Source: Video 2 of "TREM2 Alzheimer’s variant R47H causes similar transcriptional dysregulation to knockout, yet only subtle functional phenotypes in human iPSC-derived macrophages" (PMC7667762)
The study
The authors differentiate isogenic human iPSC lines (wild type, homozygous R47H TREM2, TREM2 knockout) into macrophages (pMac), used as a simple model of human microglia, and compare their behaviour, including handling of neuronal material, and their gene expression.

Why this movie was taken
It illustrates one of the two phagocytosis assays, using wild-type pMac only. In a 96-well plate, 20,000 pMac were given 1 µg of synaptosomes, a synapse-enriched fraction of rat cortex; particles are about 1.5 µm across. Synaptosomes carry pHrodo iFL Red (red), an acid-sensitive dye that is brighter at low pH. Grey is transmitted light; blue is probably the NucBlue nuclear stain given to pMac in this assay (the caption does not name it). Single panel, 20x objective, one image every 10 min for 3 h, 19 frames, played at 2 frames per second. No clock or scale bar.

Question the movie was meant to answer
Does the red signal from the synaptosomes change over time in the presence of pMac, and if so when and where relative to the cells?

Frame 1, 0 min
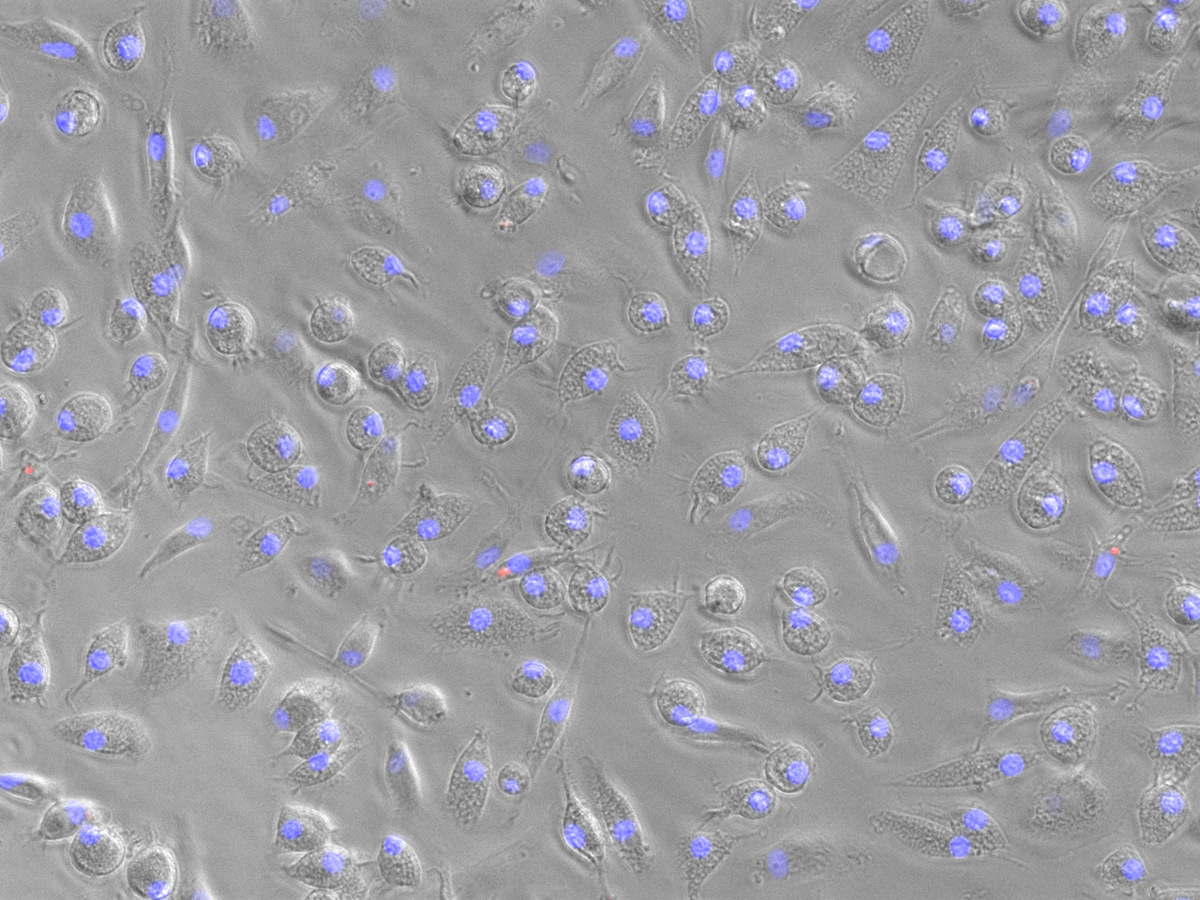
These human iPSC-derived macrophages are professional phagocytes, standing in here for microglia, the brain cells that clear synaptic material. In macrophages generally, surface receptors bind a particle, actin pushes membrane around it, and the sealed phagosome is acidified by the proton-pumping V-ATPase as it matures and fuses with lysosomes. The synaptosomes carry pHrodo, which is dim at the near-neutral pH of medium and brightens in acid, so the experiment asks whether the cells can bring this cargo into acidic compartments, and how fast. The signal therefore reports binding poorly and acidification well.

At the start, the population is dense and mixed in shape: some macrophages are rounded, others are spindles or broad, well-spread cells, and several bear ruffles or fine processes, as expected of adherent, membrane-active cells. Many have coarsely granular, vesicle-rich cytoplasm, and one rounded cell holds a large vacuole with its nucleus, probably NucBlue-stained, pressed to the edge. Almost no cell has pHrodo signal; the few bright specks lie on or beside cells, for example near the nucleus of an elongated one. These may be early uptake before imaging began, or clumps bright enough to show at neutral pH. Most cargo is thus not yet in acid, though dim synaptosomes could already be bound.

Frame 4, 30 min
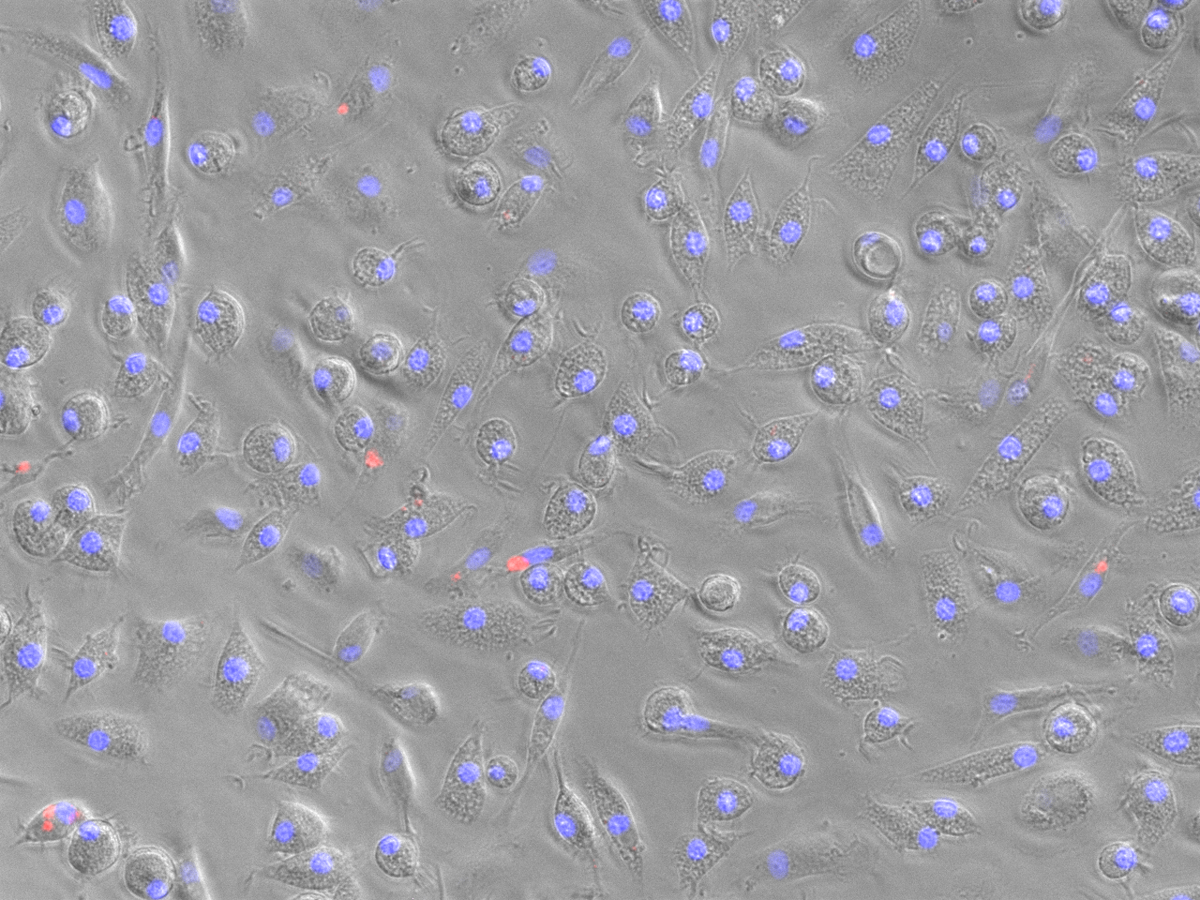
A few macrophages are now delivering synaptosomes into acidic compartments, while most have yet to show any. In the thin cell that began with a faint speck, pHrodo becomes a compact cluster within 10 min and stays bright. The elongated cell's patch beside its nucleus enlarges steadily, and another cell has signal flanking its nucleus by 20 min. This growth at fixed places in cells makes inert, neutral-pH clumps a less likely explanation for those early specks. More probably, phagosomes are acidifying and gathering near the nucleus, where lysosomes concentrate in macrophages, though newly arriving cargo could add to the brightening.

By 30 min, small specks appear in a cell just beneath a knobby clump that has sat at its edge since the start, possibly bound material being taken in piecemeal. The brightest cells are mostly thin or elongated, whereas many rounded, granular cells remain dark. Uneven cargo contact or differing phagocytic states could explain this. Neighbours keep reshaping and swinging their processes, so the dark cells are active too.

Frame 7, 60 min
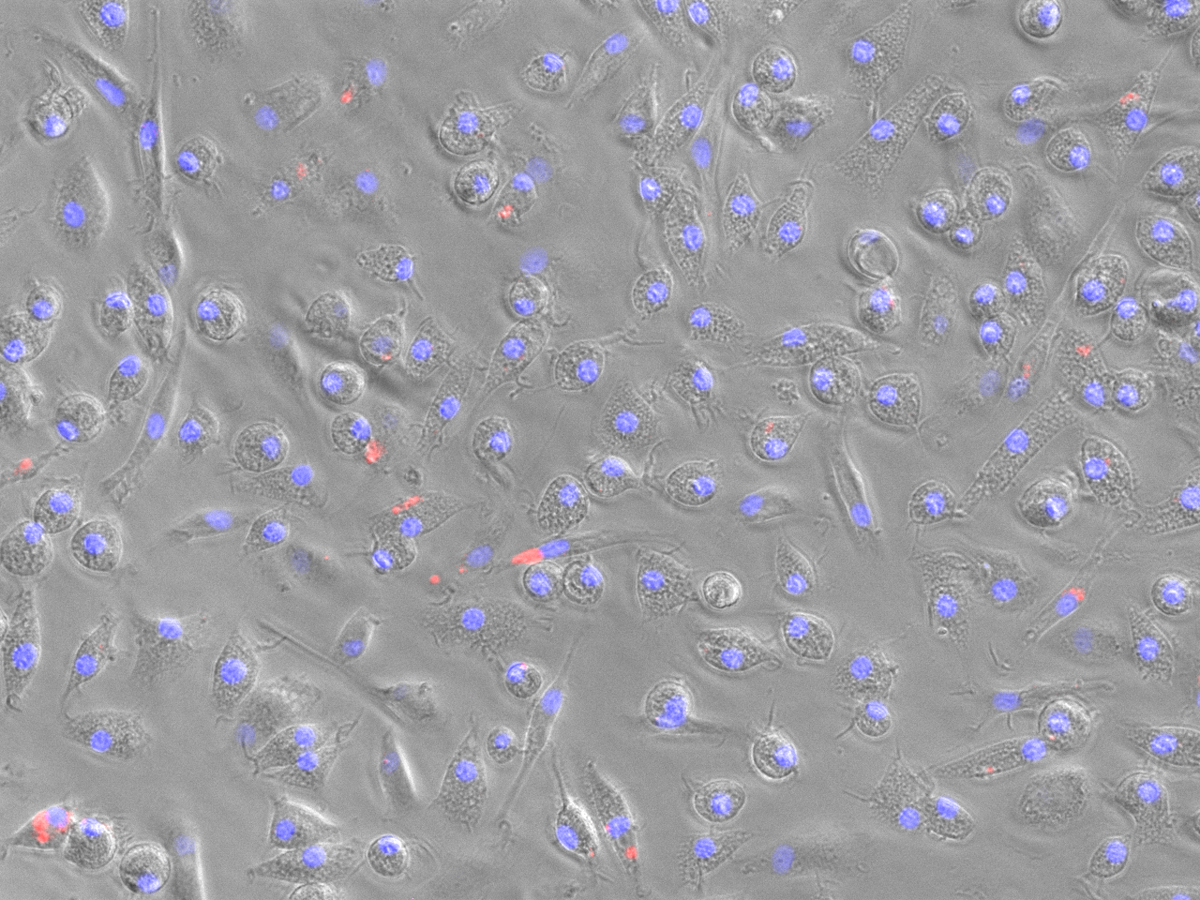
Acidification of synaptosome cargo is spreading to more macrophages while the early responders keep what they have. About one cell in five now has signal near its nucleus, against roughly one in twelve at 30 min. By 40 min, pHrodo specks have strengthened at one end of a spindle cell and beside the nucleus of a broad cell that were nearly dark before, and both grow further by 60 min. The cell with the knobby clump now holds a bright row of cargo along that margin. The clump, however, has come away from the margin by 60 min and looks no smaller than at the start, so piecemeal uptake from it is less likely; the cell may have taken up other, dimmer particles.

Rounded, granular macrophages are now joining in: one carries a few specks near its nucleus from 30 to 40 min, and another gains faint ones by 50 to 60 min. This weakens my suggestion that such cells might be in a different phagocytic state; they may simply meet cargo later or hold less of it. In macrophages generally, acidification is progressive, as a sealed phagosome gains proton pumps by fusing with endosomes and lysosomes (PMC7829662), so the staggered onsets probably reflect scattered encounters as well as maturation time. Most cells, though mobile and ruffling, remain dark.

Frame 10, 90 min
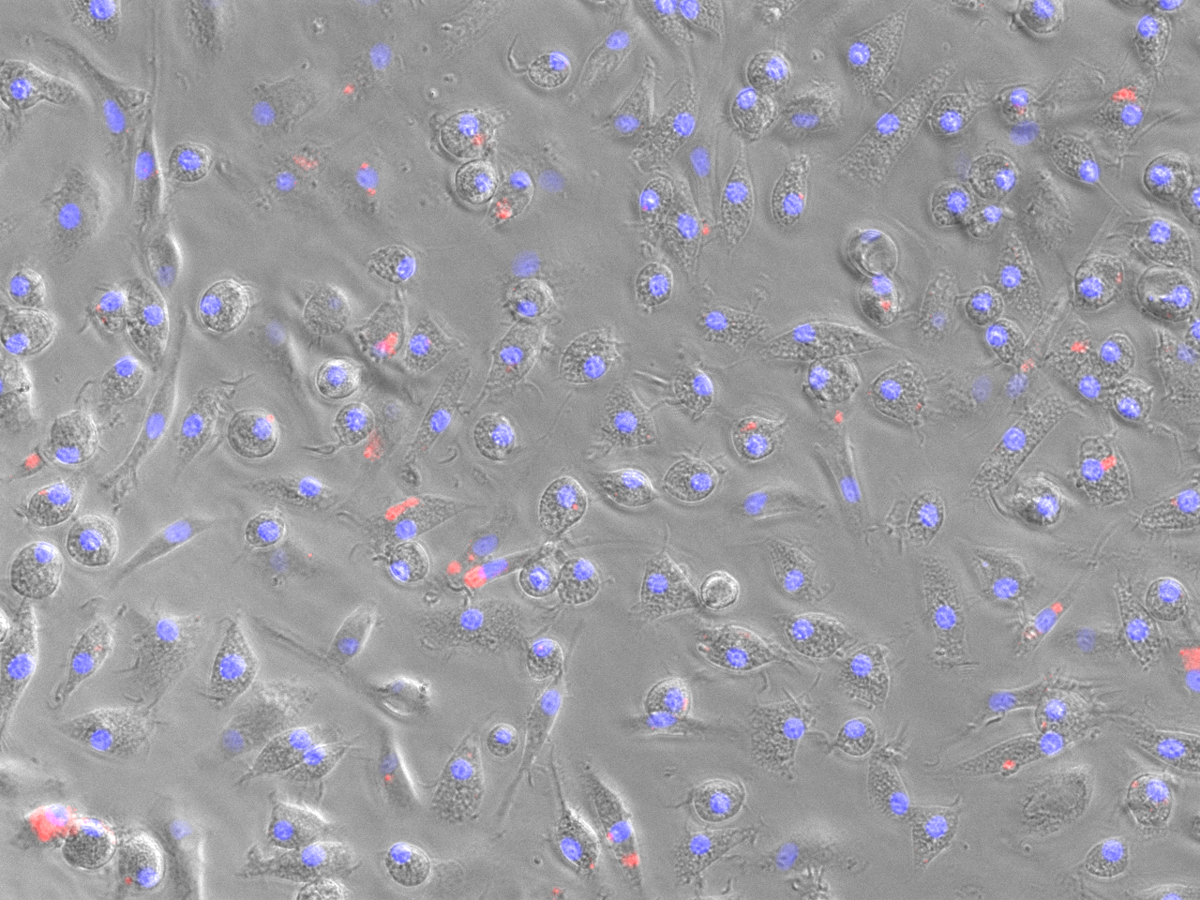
Acid delivery is still spreading, and cells with only traces of cargo are building larger acidic stores, so the total area of pHrodo signal nearly doubles in this half hour. A granular macrophage with faint specks at 60 min holds a bright cluster by 80 min, and a rounded one goes from a speck to a bright patch by 90 min. Such growth fits phagosomes maturing, fusing or gathering as more cargo arrives, though pHrodo cannot separate these. One early responder goes the other way: the thin cell's compact cluster loosens and dims after 70 min. Its phagosomes may be dispersing, or the cell may be leaving the focal plane, since its nucleus is blurred.

The brightest elongated macrophage migrates about three nuclear diameters, and its pHrodo patch travels with its nucleus, which strongly favours internalised cargo over debris stuck to the dish. A new spot at a spindle cell's tip is less clear, because it lies next to a rounded neighbour and either could own it.

One rounded macrophage spreads into a broad, ruffled cell between 60 and 80 min yet stays dark. Shape is therefore a passing state here, and spreading alone does not bring detectable acidified cargo.

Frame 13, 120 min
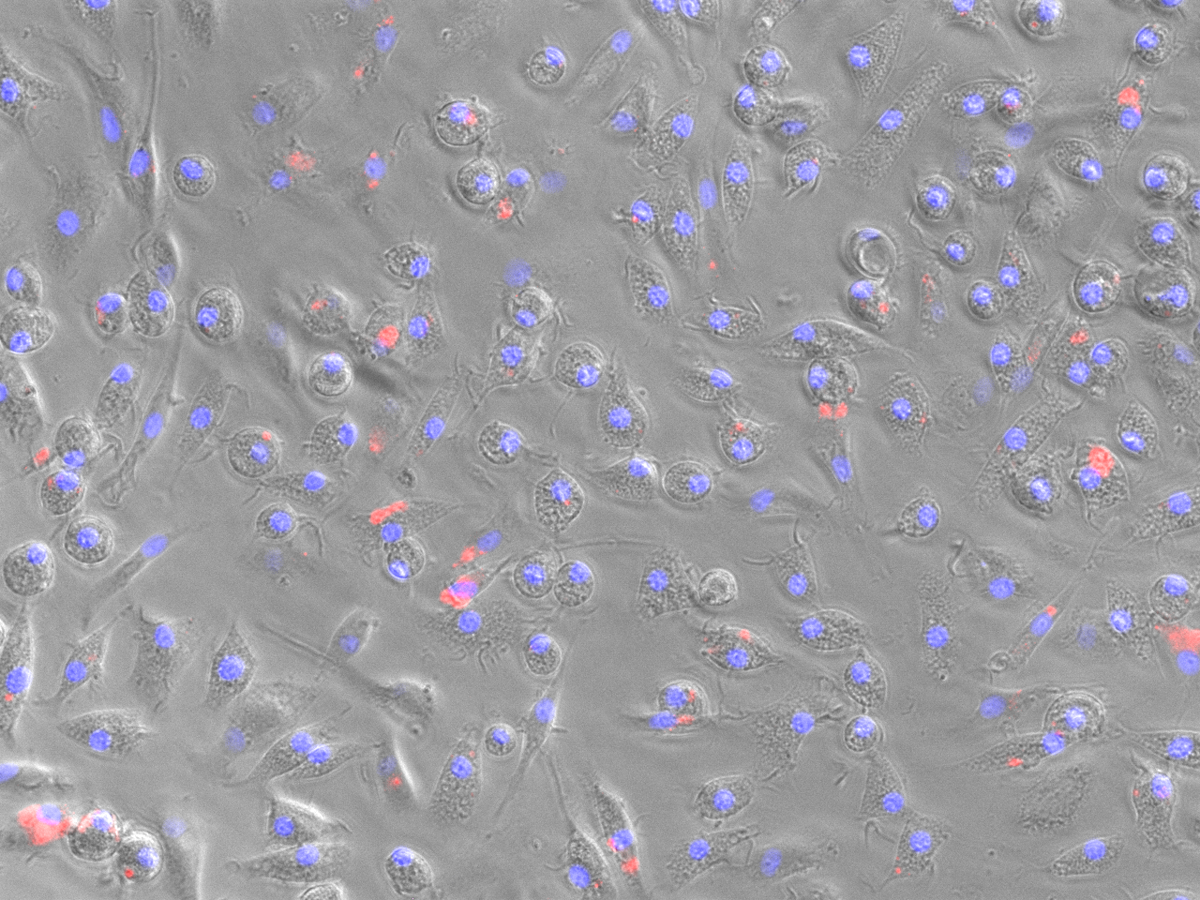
The macrophages are now mostly enlarging acidic stores they already had, while new cells still join in. The granular macrophage whose patch lay beside its nucleus at 90 min builds a large, lumpy pHrodo cluster, more than doubling it by 100 min and then adding to it more slowly. Several distinct lumps suggest phagosomes gathering, though further acidification or new cargo could contribute.

An elongated, granular cell that was dark at 80 min shows its first faint specks at 90 to 100 min and a scatter by 120 min, and over this half hour the share of cells with signal near the nucleus rises from about a third to nearly half. First detectable acidification is therefore still occurring well into the second hour, probably through late encounters or slow build-up to a visible level. The thin early responder's cluster stays loose and dim.

In the brightest migrating cell, the nucleus shifts until it overlaps the patch; in this projected view, that means cargo above or below it, not inside. A seemingly isolated spot moves in step with a thin cell's nucleus, so it probably sits in that cell's process. The spot at the spindle tip becomes two against its rounded neighbour, leaving ownership unresolved. Many macrophages remain dark.

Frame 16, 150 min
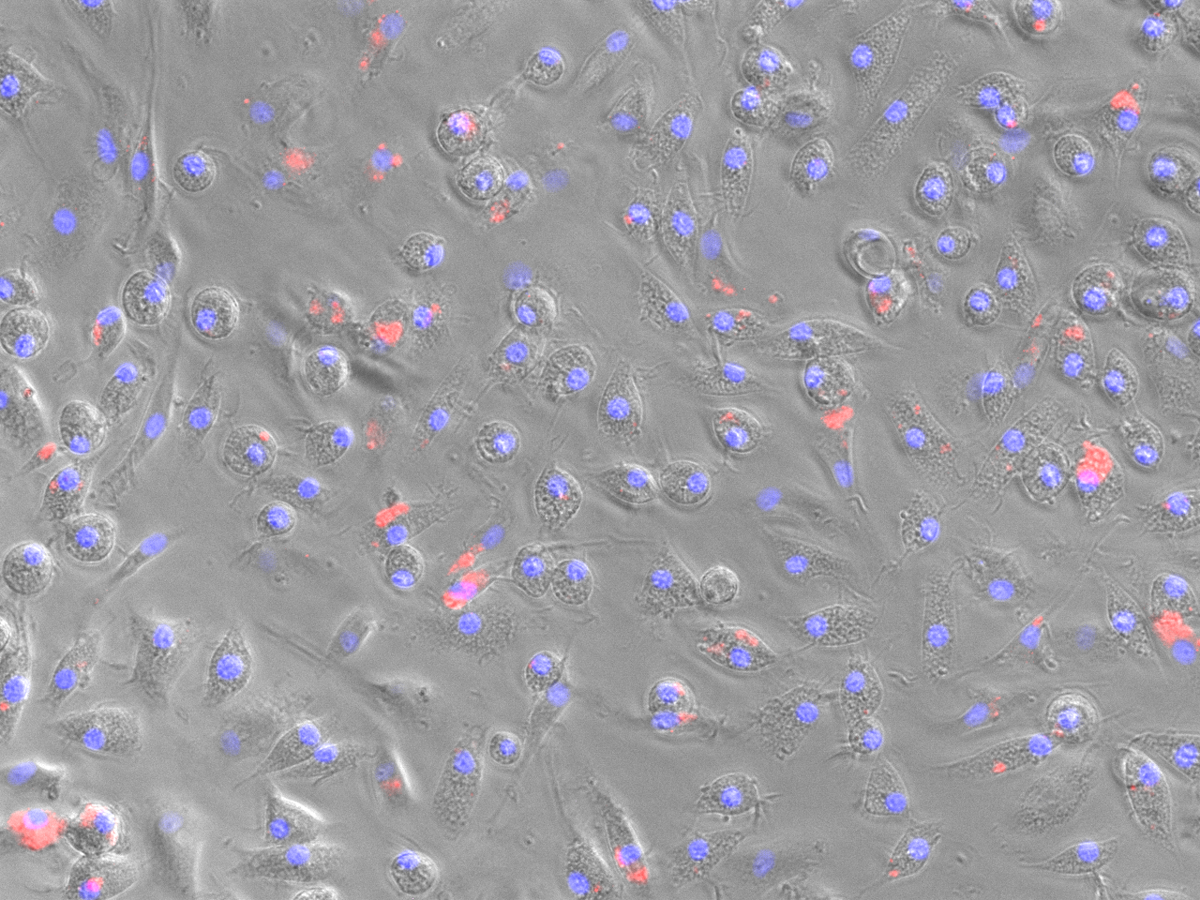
The macrophages are still adding to their acidic stores at two and a half hours, with no sign of a plateau in total signal. Fewer cells are turning positive than before, so most of the gain comes from cells that already hold cargo. The granular cell with the large cluster speeds up again: its pHrodo patch expands by more than half, mostly by 140 min, and comes to overlap the nucleus. Continued uptake, further acidification or regrouping of phagosomes could each contribute.

A broad macrophage with a speck on one side of its nucleus has a clear second one toward the opposite side by 130 min, and more by 150 min. Separate phagosomes therefore probably acidify at different sites before any gathering. A granular cell beside an already bright neighbour also acquires several specks.

The thin cell's nucleus advances toward its isolated spot, where a second cluster appears and closes up with the first, supporting cargo in its process. At 150 min another spot appears well apart from these, beside a small ruffled structure outside any clear cell body, so its owner is unknown. At the spindle tip, the two spots become one mass that follows the process's taper, favouring the spindle cell as owner; the rounded neighbour still touches it but now shows separate specks of its own. Many macrophages remain dark.

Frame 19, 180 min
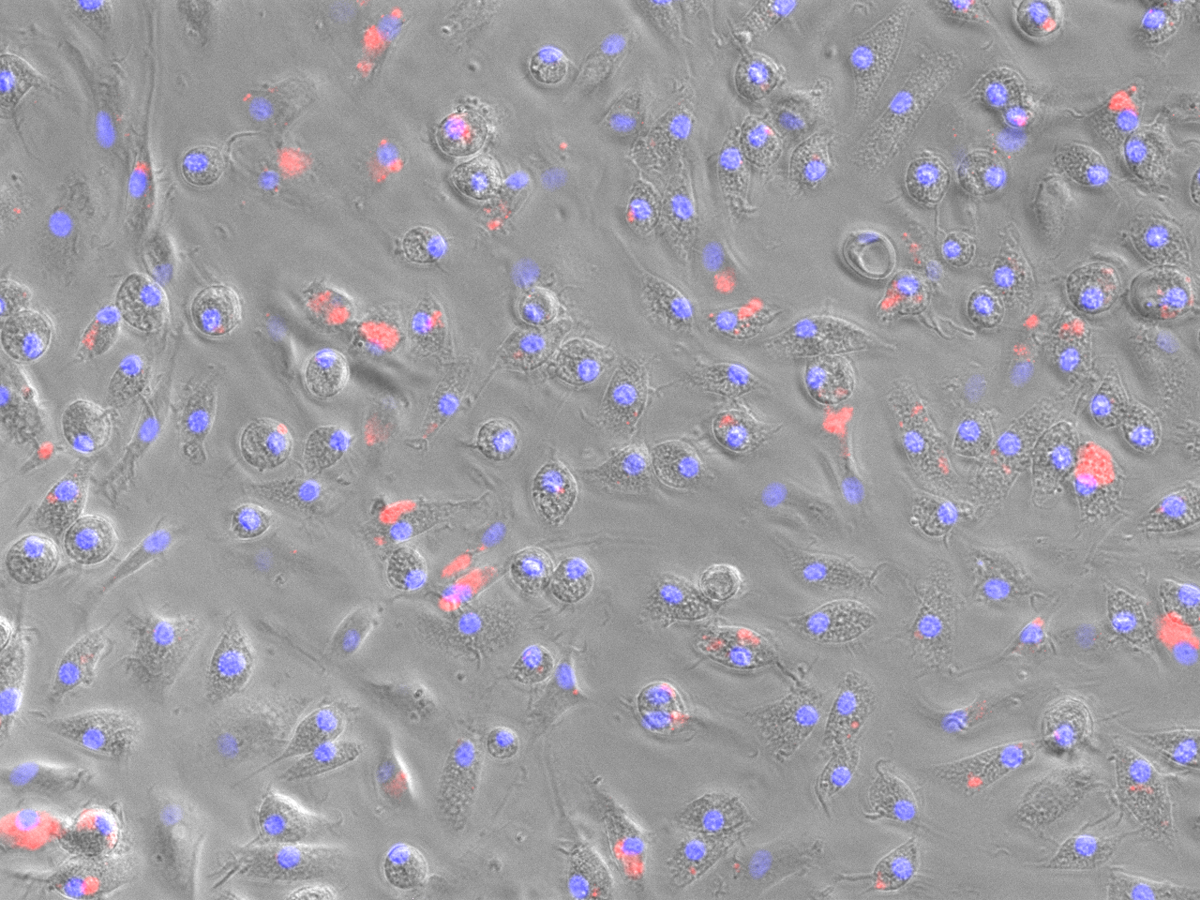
The macrophages end the movie recruiting a few new cells and consolidating older cargo. An elongated granular cell with only a trace of pHrodo at its margin at 150 min builds it into a clear spot that lies closer to the nucleus by 180 min. This fits inward phagosome transport, although phagosomes of about 1 µm often move both ways in macrophages (PMC5719076). Another elongated cell gains a faint speck beside its nucleus.

In a cell with scattered specks, the signal grows into a broad patch, mostly by 170 min, probably through further acidification and phagosome gathering. The thin cell's spots condense beside its nucleus. The separate spot that appeared at 150 min brightens and swells until 170 min, when it comes to lie against a broad neighbour's cluster, which has itself grown toward it. That spot was never seen joined to the thin cell's cargo, so it may belong to a flat process of the broad neighbour. At the spindle tip, signal now trails from the mass down the process toward the spindle cell's nucleus, which strengthens the case that the spindle cell owns it, though overlap with the rounded neighbour cannot be excluded.

Overall, pHrodo rises from early on, almost always at cells and often near nuclei, without an evident plateau. This supports uptake into acidic compartments, though no inhibitor control is shown, and close to half of the macrophages remain dark.

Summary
Macrophages clear particles by binding and engulfing them, then acidifying the sealed phagosome as it matures toward the lysosome. pHrodo on the synaptosomes brightens in acid, so it mainly reports this last stage; neither binding nor cup closure was resolved here. At 0 min almost all macrophages were dark, with a few specks on or beside cells. By 20 to 30 min a few cells, mostly thin or elongated, held growing clusters, and by 60 min rounded, granular cells were joining in. From 90 to 150 min many positive cells built scattered specks into larger stores, often beside the nucleus, probably through phagosome gathering, further acidification and continued uptake; one thin early responder instead loosened and dimmed, perhaps partly by leaving focus. Cells with signal near the nucleus rose from about 3% at 0 min to 20% at 60 min, a third at 90 min and nearly half at 120 min, then only slowly to just over half at 180 min. Total signal kept rising without an evident plateau, so late growth came mostly from cells already loaded. Throughout, the macrophages ruffled, migrated and changed shape, and in one migrating cell the cargo travelled with the nucleus, as expected if it was inside.

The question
Yes: pHrodo signal from the synaptosomes increases in the presence of pMac. It is sparse at 0 min. The area of signal at 60 min is about a sixth of its final value, and it reaches about a third at 90 min, half at 120 min and three quarters at 150 min. It appears almost always at cells, commonly beside the nucleus or in a process, though a few spots have no certain owner. The movie answers when and where clearly but supports the mechanism only partly. Persistent, growing, cell-associated signal favours uptake and acidification. However, a projected view cannot always separate inside from above or below, and the movie includes neither a cell-free control nor an inhibitor. In mouse microglia, blocking actin with cytochalasin D or the proton pump with bafilomycin A1 is reported to abolish the pHrodo-synaptosome signal (PMC12274743). In the paper's companion movie with dead neuronal cells, targets lying outside or against macrophages already glow dimly, so faint signal alone need not mean acid. Dark cells could still hold unacidified cargo.

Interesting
1. Loading is very uneven: at 180 min the ten most loaded of about 155 macrophages hold roughly half of the signal near nuclei, beside neighbours with little or none. This could reflect chance contact or differing phagocytic capacity. The unevenness is clear; its cause is not. Adding an always-bright cargo label would count binding, and a second, differently labelled dose would show whether the same cells eat again.

2. One granular macrophage goes from a small patch at 90 min to a large, lumpy cluster about six times larger by 150 min, in two bursts near 100 and 140 min. It may have met aggregates, or its phagosomes may have converged. The growth is certain; the route is a guess. Faster confocal imaging with a LAMP1 reporter, with and without microtubule disruption, could separate these.

3. A spot that appeared at 150 min outside any clear cell body, beside a small ruffled structure, brightened within 20 min and came to lie against a broad neighbour's cluster. It may be cargo acidifying in a thin, flat process and being drawn in, but an overlapping cell could also hold it, so my confidence is low. Membrane-labelled macrophages imaged in three dimensions would show which cell encloses such a spot.

